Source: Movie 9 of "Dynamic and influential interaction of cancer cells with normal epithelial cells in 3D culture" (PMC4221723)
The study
The authors grow human breast cancer cells (MDA-MB-231) together with non-cancerous canine kidney epithelial cells (MDCK) in a basement membrane gel (Geltrex), film them live, and ask how the two cell types behave towards each other. In such gels MDCK cells alone form spheres with their basal side facing outwards.

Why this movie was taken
It is one of a series of co-culture films, made to follow the two cell types at close range. MDA-MB-231 cells express GFP (green); MDCK cells express mCherry-CAAX, a membrane-targeted red marker. No drug is added. Cultures were grown 7-12 days; the exact day and mixing ratio for this film are not clearly stated. Single panel, spinning disc confocal, one time point every 4 min for 13 h 32 min (clock in h:min:s). Each time point is a stack of 16 planes 2 µm apart; how the stack is displayed is not stated. Scale bar 70 µm.

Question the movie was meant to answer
What do the green and red cells do when they are close together in the gel, and does the appearance or location of the red signal change over time?

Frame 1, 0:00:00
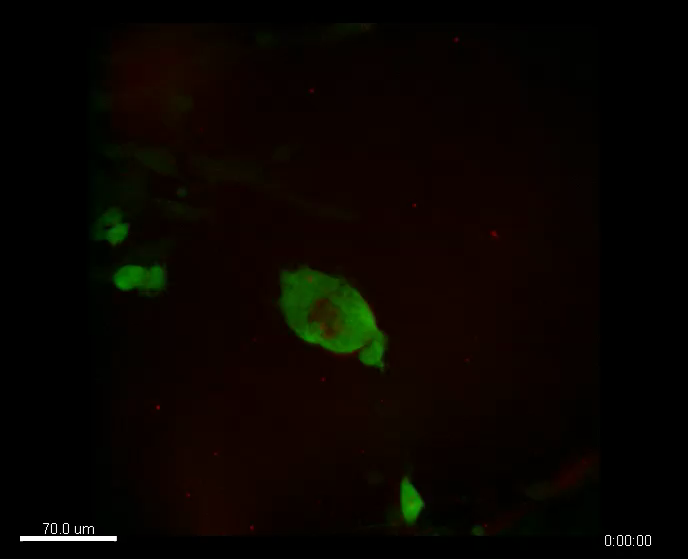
Two epithelial cell types share a laminin-rich gel here. MDCK cells normally adhere through E-cadherin, polarise against the matrix and build spheres, and mCherry-CAAX, anchored in the membrane by its lipid tail, should outline each cell. MDA-MB-231 cells are mesenchymal-like, lack E-cadherin and invade singly or in loose groups, with GFP filling their cytoplasm. The film asks what these cells do to each other at close range, and whether MDCK membrane stays in intact cells or ends up elsewhere.

At the start, the cancer cells dominate. A compact GFP-positive body about 75 by 50 µm, too large for a typical single MDA-MB-231 cell, is probably a tight cluster, although internal borders are too faint to exclude a giant cell. A smaller cancer cell or lobe adjoins one end. Inside, a GFP-poor region roughly 25 µm across holds dim, patchy mCherry instead of a crisp membrane outline. This could be an enclosed MDCK cell, its remains, or internalised membrane; overlap in depth could also place it above or below. A separate small mCherry spot already lies between this patch and the cluster's other end. Elsewhere, rounded and spindle-shaped cancer cells lie apart, and mCherry specks dot the gel, perhaps shed MDCK fragments. No MDCK sphere is in focus, but a blurred, rounded mCherry-positive body some 80 to 100 µm across at one edge of the field is probably one lying at another depth.

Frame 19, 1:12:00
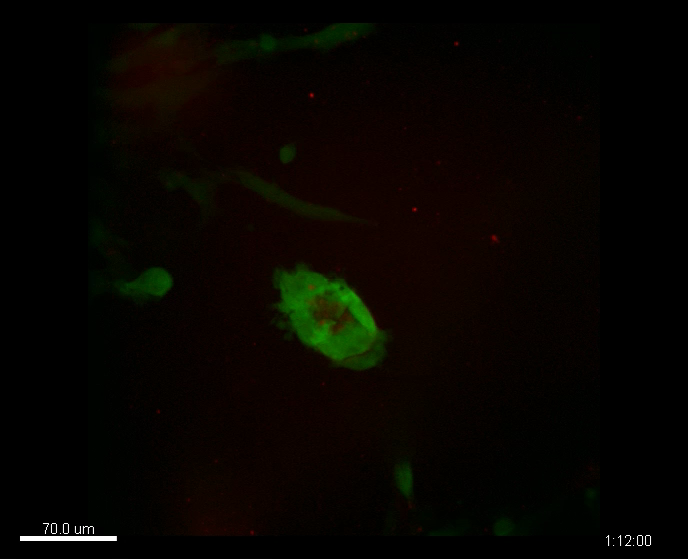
The GFP-positive body is behaving as a cluster of cancer cells rearranging against one another, which weakens the giant-cell reading. The small cell at its end loses its pointed, pinched-off shape within the first half hour and spreads as a broad cap, with a thin GFP-poor seam, faintly lined with mCherry, between it and its neighbours. By an hour a smooth, elongated cell stands out along one flank, while the opposite side grows ragged, short protrusions, probably actin-driven probing of the gel. The cluster hardly travels, so its cells seem to hold together even without E-cadherin, perhaps through other adhesions or shared matrix.

The central mCherry stays inside but goes from a rounded patch to irregular pieces as GFP-positive cytoplasm encroaches. Surrounding cells may be squeezing or partitioning MDCK material; uptake is not shown. A slight focus shift, suggested by distant cells brightening as the lower spindle cell fades, could also expose such borders. A nearby isolated cancer cell contracts into a teardrop.

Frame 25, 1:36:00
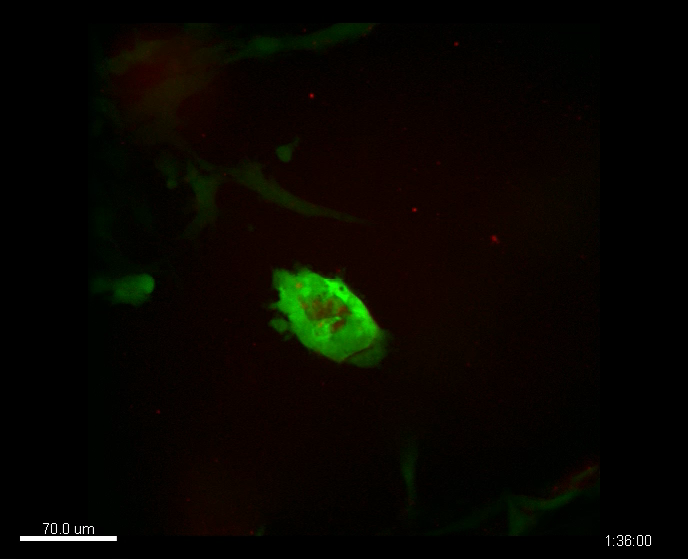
The cancer-cell cluster keeps remodelling in place, and a small mCherry-marked body is now moving through its GFP-positive region. This spot had sat almost still between the central patch and the ragged end since filming began; from about 1:20 it shifts roughly 9 µm toward that end, while the end's outer edge and the specks in the gel hardly move, so stage drift cannot explain it. A cancer cell has probably internalised MDCK membrane and is carrying it in a vesicle, though a fragment in a cleft or overlapping in depth would look similar. The larger central patch stays enclosed, with a still irregular border.

On the ragged side, a protrusion swells into a rounded lobe about 12 µm across on a narrow neck, more like a bleb or a small cell edge than a thin probe. The teardrop cell pulls its rounded end about 12 µm away from the cluster, probably as a retracting rear. The cluster's brightening, the cap's dimming and newly clear branched cells at the margins suggest continuing focus drift.

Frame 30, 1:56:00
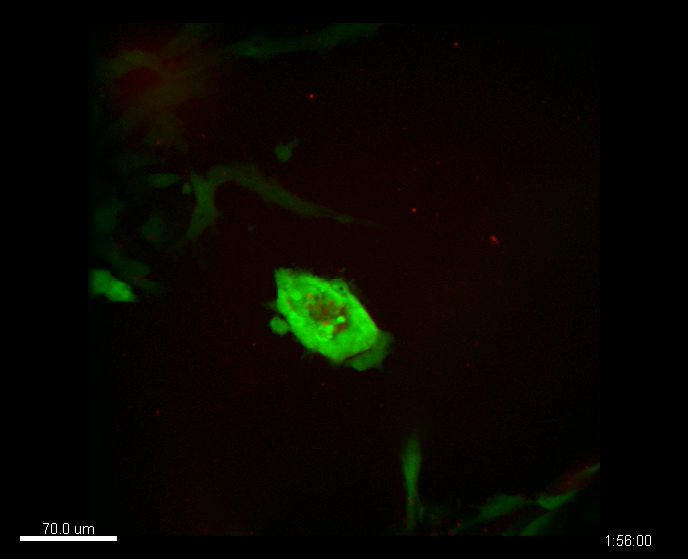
The mCherry-marked piece in the cancer-cell cluster reverses course. It pauses near the ragged end until about 1:44, then moves roughly 10 µm back toward the central patch. Because it stays compact while distant specks hold still, two-way vesicle transport inside a cancer cell fits, but rearranging neighbours could also push a fragment trapped between them. A rounded GFP-rich body becomes distinct beside it. The central mCherry remains enclosed and patchy as GFP-positive material within it condenses into a bright clump, so no wholesale clearance is visible.

The ragged end pulls in most of its short protrusions and sharpens into a blunt corner, probably through actomyosin contraction. The rounded lobe persists, which argues against an ordinary bleb, since these usually retract within minutes; a stable cell extension or partly separated fragment is likelier. The isolated teardrop cell withdraws its near end another 13 µm or so, consistent with a migrating rear. Spindle and branched cells emerging elsewhere probably reflect further focus drift; some lie across the blurred mCherry-positive body, suggesting that cancer cells have spread over a probable MDCK sphere.

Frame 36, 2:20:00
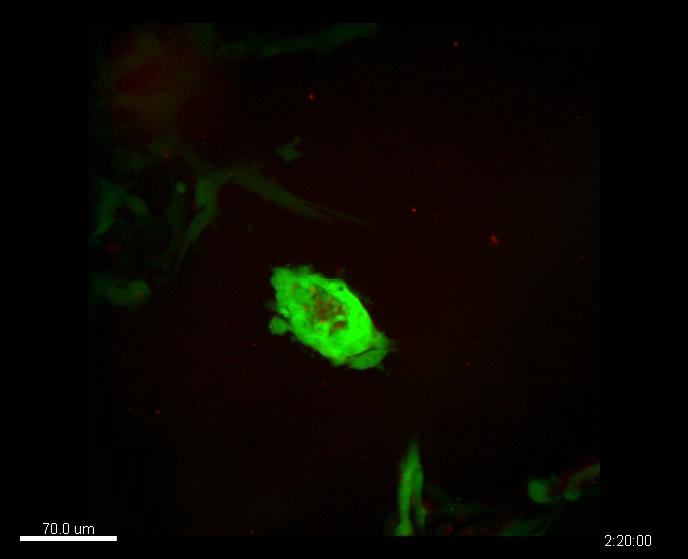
The cancer-cell cluster keeps reshaping from within without travelling, and its neighbours are sharing a tighter boundary. The cap cell compresses from a broad sheet into a narrow lens, its seam sharpens, and the flank cell brightens and pushes a spiky tip past it by 2:20. This probably reflects the flank cell advancing or thickening along its neighbour, though focus may add to the brightening. At the other end, the blunt corner rounds into a lobe within minutes, so that contraction was temporary; the older side lobe persists.

The central mCherry material stays enclosed. The bright GFP clump beside it thins, leaving a clearer crescent of mCherry, which suggests local rearrangement rather than clearance or spread.

The isolated teardrop cell withdraws at about 2 µm per minute and leaves the field by 2:12, fast enough to suit rear retraction; a dimmer cell then occupies its place. Near the lower margin, an elongated cancer cell appears as a compact, rounded body from 2:08, through contraction or a change of focus; division is not shown. Rounded mCherry-marked bodies about 10 µm across come into view close to cancer cells there, probably MDCK fragments or dying cells.

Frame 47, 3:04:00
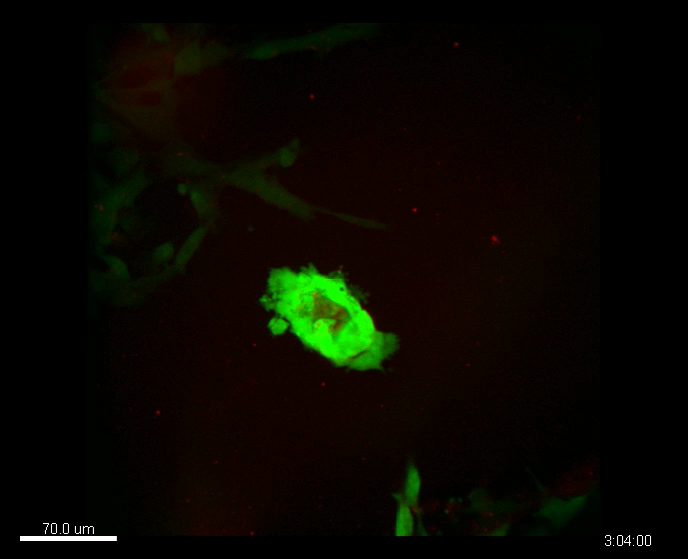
The cancer-cell cluster turns from tightening to probing its surroundings, still without travelling. The cap cell, squeezed into a lens at 2:20, first puts out spikes from its outer corners and by 3:04 spreads a broad, ragged sheet, so its compression was temporary; actin-driven protrusion is the probable cause. The seam persists but blurs in places. At the opposite end, a finger-like extension grows out above the side lobe by 2:48, then gives way to small rounded knobs, perhaps blebs as the cortex contracts. Fine projections also multiply along the flank.

The central mCherry stays enclosed, becoming a more even, angular patch as a GFP-positive tongue fills in beside it. A small mCherry spot that has kept this place for over an hour now sits within the tongue, consistent with internalised MDCK membrane, though depth overlap remains possible. Away from the cluster, dim cancer cells near the blurred MDCK body also contain small mCherry spots, so cancer cells carrying such pieces are not confined to the cluster.

The lower spindle cell withdraws its tip about 15 µm, mostly by 2:40, and narrows at a waist. The compact cell near the margin becomes angular again, favouring reversible rounding over division, although focus may contribute.

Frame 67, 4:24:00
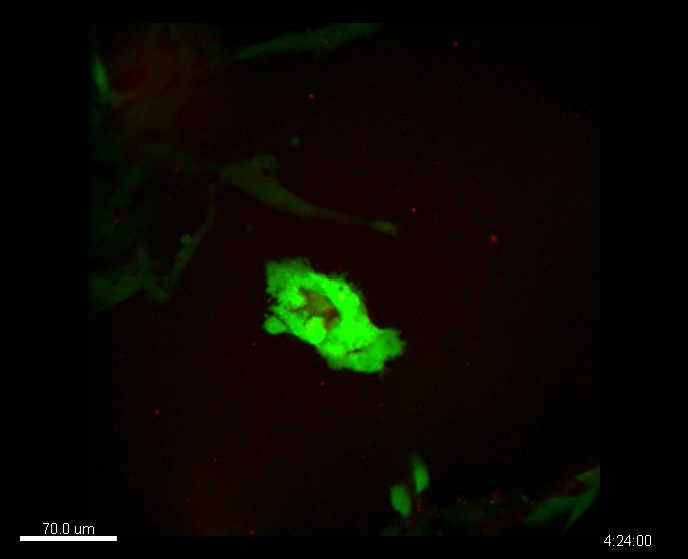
The cancer cells are again moving small pieces of mCherry-marked membrane while the central store stays in place. The spot that reversed course before 2:00 had settled at the edge of the central patch; it leaves there, becomes clear near the GFP-rich flank by 3:32 and slides about 18 µm along it by 4:24. Repeated moves by one compact body fit a vesicle of internalised MDCK membrane inside a cancer cell, although a fragment dragged along a cleft is possible. The GFP-positive tongue beside the central mCherry condenses into a smooth, round body about 14 µm across by 3:44 and persists, perhaps a rounded cell or lobe, with its own small mCherry spot. The ragged end flattens into a broad sheet by 4:24, and the side lobe's narrow neck broadens.

The lower spindle "waist" at 3:04 was probably a border between two cells: one rounds up between 3:56 and 4:12, and the other then loses its tail. On the cluster's other side, a branched cancer cell withdraws one arm by 3:44, apparently leaving a GFP-positive fragment, while its long arm keeps a swollen tip.

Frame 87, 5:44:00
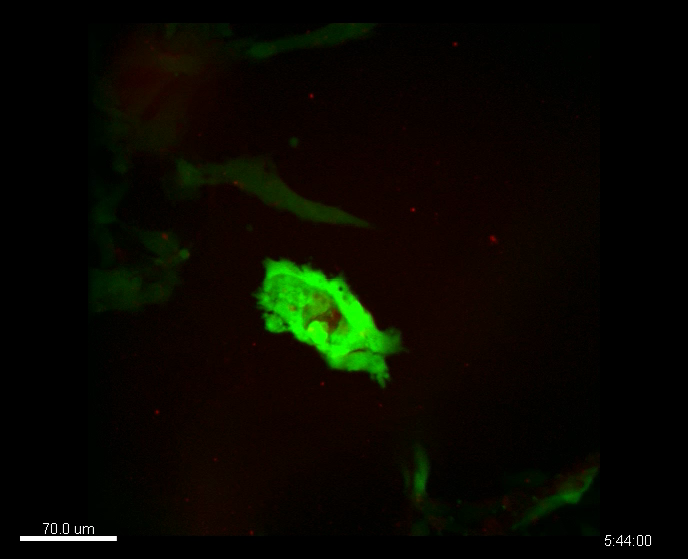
The cancer-cell cluster keeps rearranging around its enclosed mCherry store, which persists without spreading. The bright flank cell appears to narrow and extend around the ragged end, where a GFP-rich rim arcs over dimmer neighbours by 5:32. It may be crawling over them, though focus could expose the rim. The cap cell's sheet draws in and seems briefly cleft near 5:04, then a downward prolongation forms and persists, so protrusion has shifted to one corner.

The spot with both signals travels about 30 µm further along the flank toward the cap. This favours MDCK membrane carried inside the flank cell, although its slow net speed, about 0.4 µm/min, could reflect cytoplasmic flow or movement of the cell body. Another mCherry spot, long present at the patch's ragged-side edge, stands clear by 5:04 after shifting several µm away from the patch. The branched cell outside the cluster also holds small mCherry spots, where no central store can confuse the picture.

The rounded lower cell elongates again and leaves the plane or field by 5:04, so its rounding was not mitosis in view. The branched cell's long arm retracts about 20 µm, absorbing its swollen tip, probably as a rear.

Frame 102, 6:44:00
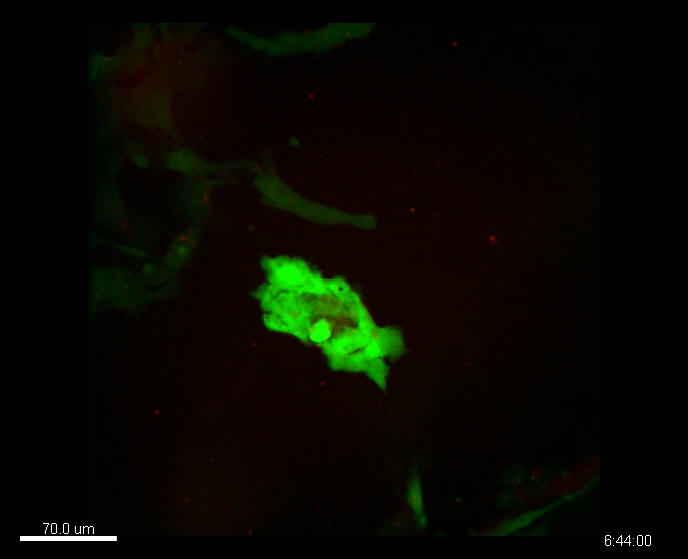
The cancer cells redistribute around their mCherry store while the cluster holds its position. The bright GFP band along the flank thins from about 6:04, and by 6:44 GFP concentrates in a rounded mass about 20 µm across at the ragged end, with a smaller bright spot beside the cap. The flank cell's thick body has probably moved to one end, though two cells could be parting. A small dark hole at the flank's edge has kept its place for hours while cytoplasm moved past it, so it is more likely a fixed object in the gel or an optical blemish than a vacuole.

The round GFP-positive body becomes a smooth, sharply bounded disc about 15 µm wide, favouring a rounded cell over a lobe; its mCherry spot stays with it, as cargo inside that cell would. Whether it is dying or preparing to divide is unclear. The central mCherry spreads toward the thinned flank but looks more diffuse, consistent with deformation rather than clearance. The spot carrying both signals slows, advancing only about 10 µm to the cap junction.

The cap's forked prolongation fills into a pointed sheet. The spindle cell nearby narrows to a thin link with its neighbour and blunts its tip.

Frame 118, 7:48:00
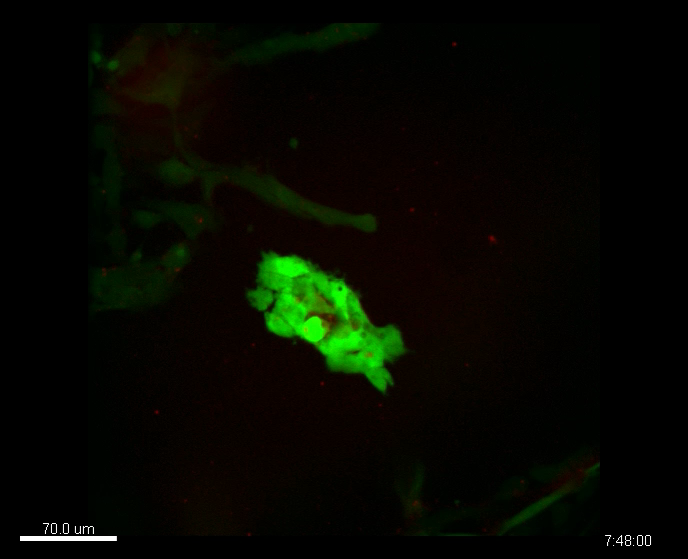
A cancer cell outside the cluster divides, and it was carrying mCherry-marked material. The elongated cell nearest the ragged end gathers into a smooth oval about 25 µm long by 6:52, a faint GFP-poor band crosses it near 7:00, perhaps its condensed chromosomes, and between 7:12 and 7:16 a cleft splits it into two rounded bodies that flatten back along the strand by 7:28. Two small mCherry spots stay with the rounded cell and one ends up in each daughter, close to the new border. That fits internalised MDCK membrane better than specks stuck outside, though attached specks are not excluded. The process with a knobbed tip belongs to a spindle-shaped neighbour lying against the dividing cell.

The cluster's ragged end resolves into smooth lobes separated by clefts. Its rounded end mass shortens into an oval by 7:16, then spreads and regrows spikes by 7:48, so contraction and protrusion still alternate. The disc-like body stays undivided, making preparation for mitosis less likely; a dying or otherwise rounded cell remains possible.

The central mCherry is cut into angular strips as GFP-positive cytoplasm pushes between them, without clear loss. The spot carrying both signals drifts about 13 µm deeper into the cap side, slow enough for cell movement or cytoplasmic flow to carry it.

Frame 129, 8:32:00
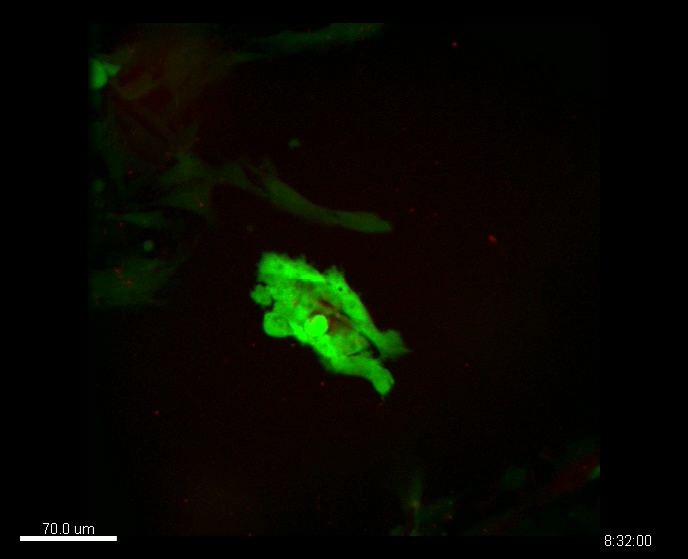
Neighbouring cancer cells in the cluster pull into long strips and begin to part at the cap end. From about 8:16 the flank cell forms a continuous band reaching one cap corner, and by 8:32 a dark cleft separates it from the cell forming the other prolongation. Elongation and a loosening contact are the probable causes. The ragged-end mass stretches toward the flank, where a spiky protrusion grows from about 8:04. The side lobe rounds up beside a deeper cleft.

The central mCherry is drawn into thin streaks along the cluster's axis, lying between GFP-rich cells as trapped MDCK membrane would, though this does not exclude uptake. The spot with both signals stays near the cap until about 8:24, then reverses and shifts some 8 µm back toward the cluster's middle by 8:32, so its long journey to the cap was not one-way. The disc-like body remains undivided, with its own spot still in place.

On the outer strand, the knobbed tip broadens and advances about 10 µm. A gap behind it from 8:04 suggests that this neighbour and a daughter of the earlier division lie end to end.

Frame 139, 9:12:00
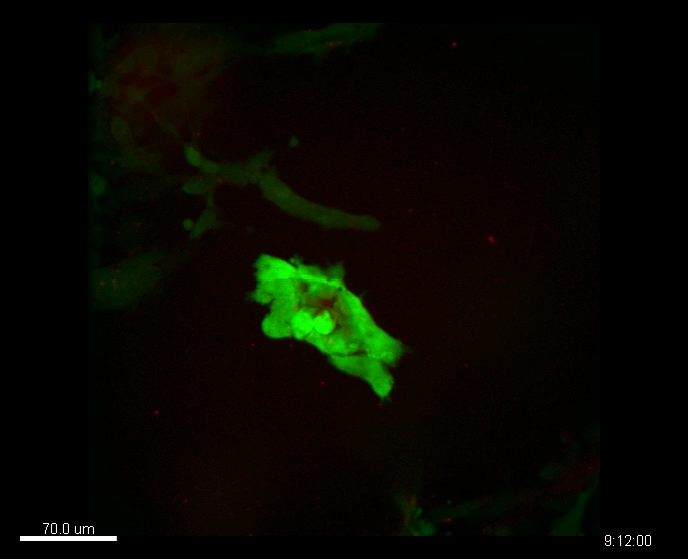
The parting at the cap end proves temporary: the cancer cells re-form close contact. Their cleft lengthens and widens until about 8:52, with a rounded GFP-positive body about 7 µm across inside it from 8:44. By 9:04 the flank cell has broadened into the space and the body is no longer distinct, leaving only a thin seam. Spreading of the flank cell probably closes the cleft; the small body could be a bleb or protrusion drawn back in. Clefts at the ragged end likewise open near 8:52, then largely fill.

As the stretched cells relax, the central mCherry streaks regather into a broader, irregular patch by about 8:52, consistent with trapped material being deformed reversibly rather than consumed or dispersed. The spot that turned back from the cap moves about 19 µm further, ending beneath the patch, so two-way transport or shifting cytoplasm carries it.

The disc-like body gains a rounded, GFP-rich partner by 9:12. A pitted GFP-rich neighbour is already visible beside it from about 8:52, and the original shrinks only slightly, so that neighbour rounding up is likelier than division, though division cannot be excluded.

On the outer strand, the tip withdraws about 8 µm, mostly late, and its gap becomes indistinct, as the two cells overlap or focus shifts.

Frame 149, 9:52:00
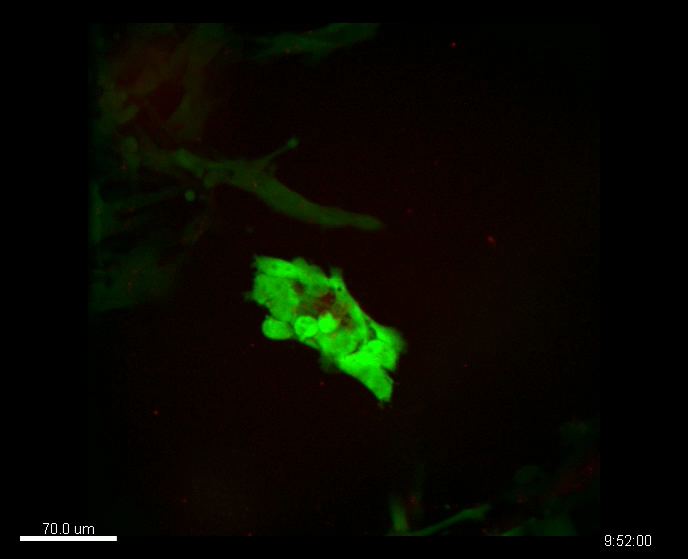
The flank cell is probably moving its body along the cluster toward the cap end. By 9:24 its GFP-rich bulk collects there, and by 9:32 it forms a compact body about 25 µm across, trailing a thin process along the flank with a dark cleft beneath. From about 9:44 this mass spreads across the cap seam, which is hard to trace by 9:52; the two cells more likely overlap or press together than fuse.

The enclosed mCherry remains patchy and central, so this cell movement neither clears nor disperses it. The disc-like body, still marked by its mCherry spot, becomes smaller and knobbly on the side facing the mCherry store, while its new partner rounds into a smooth sphere about 16 µm wide. The two stay in contact without flattening, a poor fit to respreading daughters; the original's knobs suggest cortical blebbing. The side lobe narrows at its base.

On the outer strand, the lower branch retracts from 9:32 onward while a round GFP-positive body moves about 20 µm closer, perhaps pulled by an unseen tether. A knobbed process becomes continuous on the opposite side, through growth toward the stationary knob or its shaft coming into focus.

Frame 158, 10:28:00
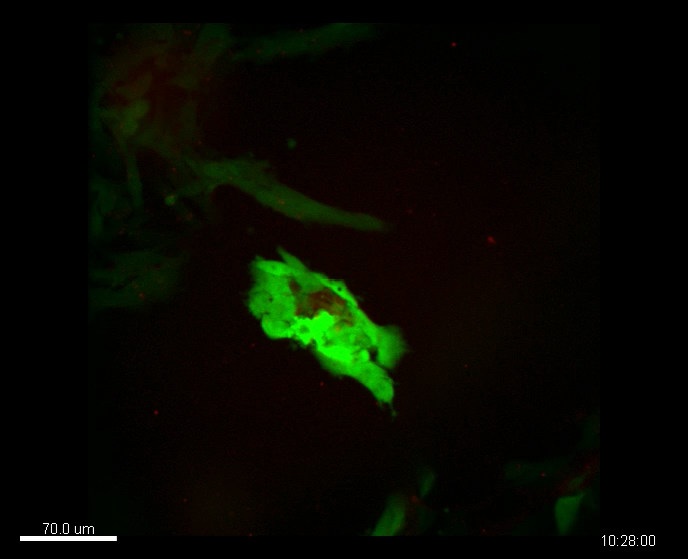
The two rounded cells beside the mCherry store abruptly lose their smooth shape, the newer partner first. The partner develops a GFP-poor centre around 10:08 and a lobed, blebbing edge by about 10:20; by 10:24 the original disc-like cell has turned jagged too, and together they form a bright mass reaching toward the side lobe. Vigorous blebbing driven by cortical actomyosin is the likely form of this change, but whether it precedes renewed spreading, apoptosis or a late mitotic exit is open. Retained GFP argues against lysis.

At the cap end, the GFP-rich mass rounds by 10:08, then flattens, and a dark gap reopens by 10:28, so the close overlap was not fusion. The prolongation's tip trails a beaded thread, probably a retraction fibre, while a spike grows about 10 µm from the ragged end.

The central mCherry becomes clearer and streaked but stays enclosed, through thinning of the overlying cytoplasm or a focus change. On the outer strand, the process shaft disappears while its knob stays put, and the round body moves another 14 µm or so away from the knob.

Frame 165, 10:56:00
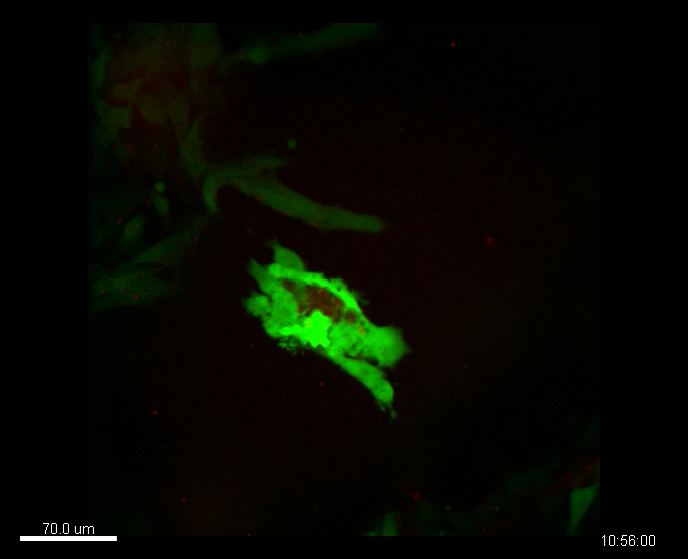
The two rounded cells beside the mCherry store now take different courses. The original, still carrying its mCherry spot, contracts into a star-shaped body about 23 µm across, knobbed all around. Where its partner lay, a ragged GFP-positive remnant is left, and by 10:48 tiny beads fringe the cluster's edge there, near the side lobe, persisting to 10:56. Sustained blebbing and shedding make apoptosis of the partner the likelier reading, although a strongly contracted live cell could look similar; the original's GFP has not leaked away.

Other cluster cells remain active. The ragged end's spike broadens into a triangular protrusion, its lobes separate, and the flank cell tightens into a bright arc. The cap gap narrows, leaving a slim cleft beside the prolongation.

The mCherry store stays enclosed, with a clearer, scalloped border and a smaller rounded pocket beside it. The spot that had turned back from the cap sets out again, covering about 17 µm toward it, so two-way carriage inside a cancer cell remains plausible, though overlap is possible.

On the outer strand, a hooked process becomes clear, by growth or focus, as the round body moves another 12 µm away.

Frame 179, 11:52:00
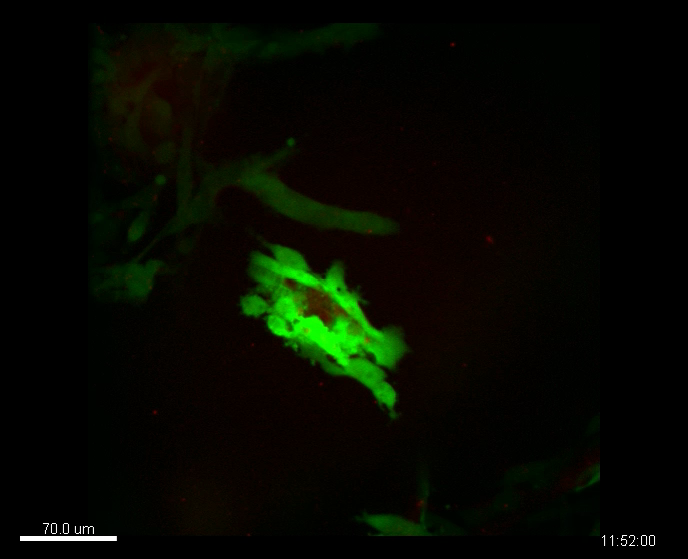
The contracted cell beside the mCherry store is spreading again, so it is alive. The star-shaped body holds its form until about 11:16, then extends toward the cap, becoming a jagged GFP-rich band nearly 50 µm long by 11:52, its mCherry spot still inside, while a dimmer sheet spreads beneath it. Its partner may not have survived: a ring with a GFP-poor core forms near the side lobe from 11:16, among the beads where that cell lay. This could be a vacuolated remnant, a curled bleb or a cup engulfing debris.

The flank pushes out a new spiky protrusion by about 11:08, which persists, and the side lobe rounds again. The mCherry store stays enclosed; its smaller pocket grows indistinct as GFP-positive material crowds in, consistent with squeezing rather than clearance. The spot nearing the cap advances about 9 µm more.

On the outer strand, the tip advances about 10 µm. Inside that strand a bright mCherry spot travels nearly 40 µm toward the tip, about 0.7 µm/min, keeping within the slender GFP-positive cells. Far from the cluster's central store, this is good evidence for MDCK-derived cargo in cancer cells. The hooked process disappears as the knob's shaft returns, at least partly through changing focus.

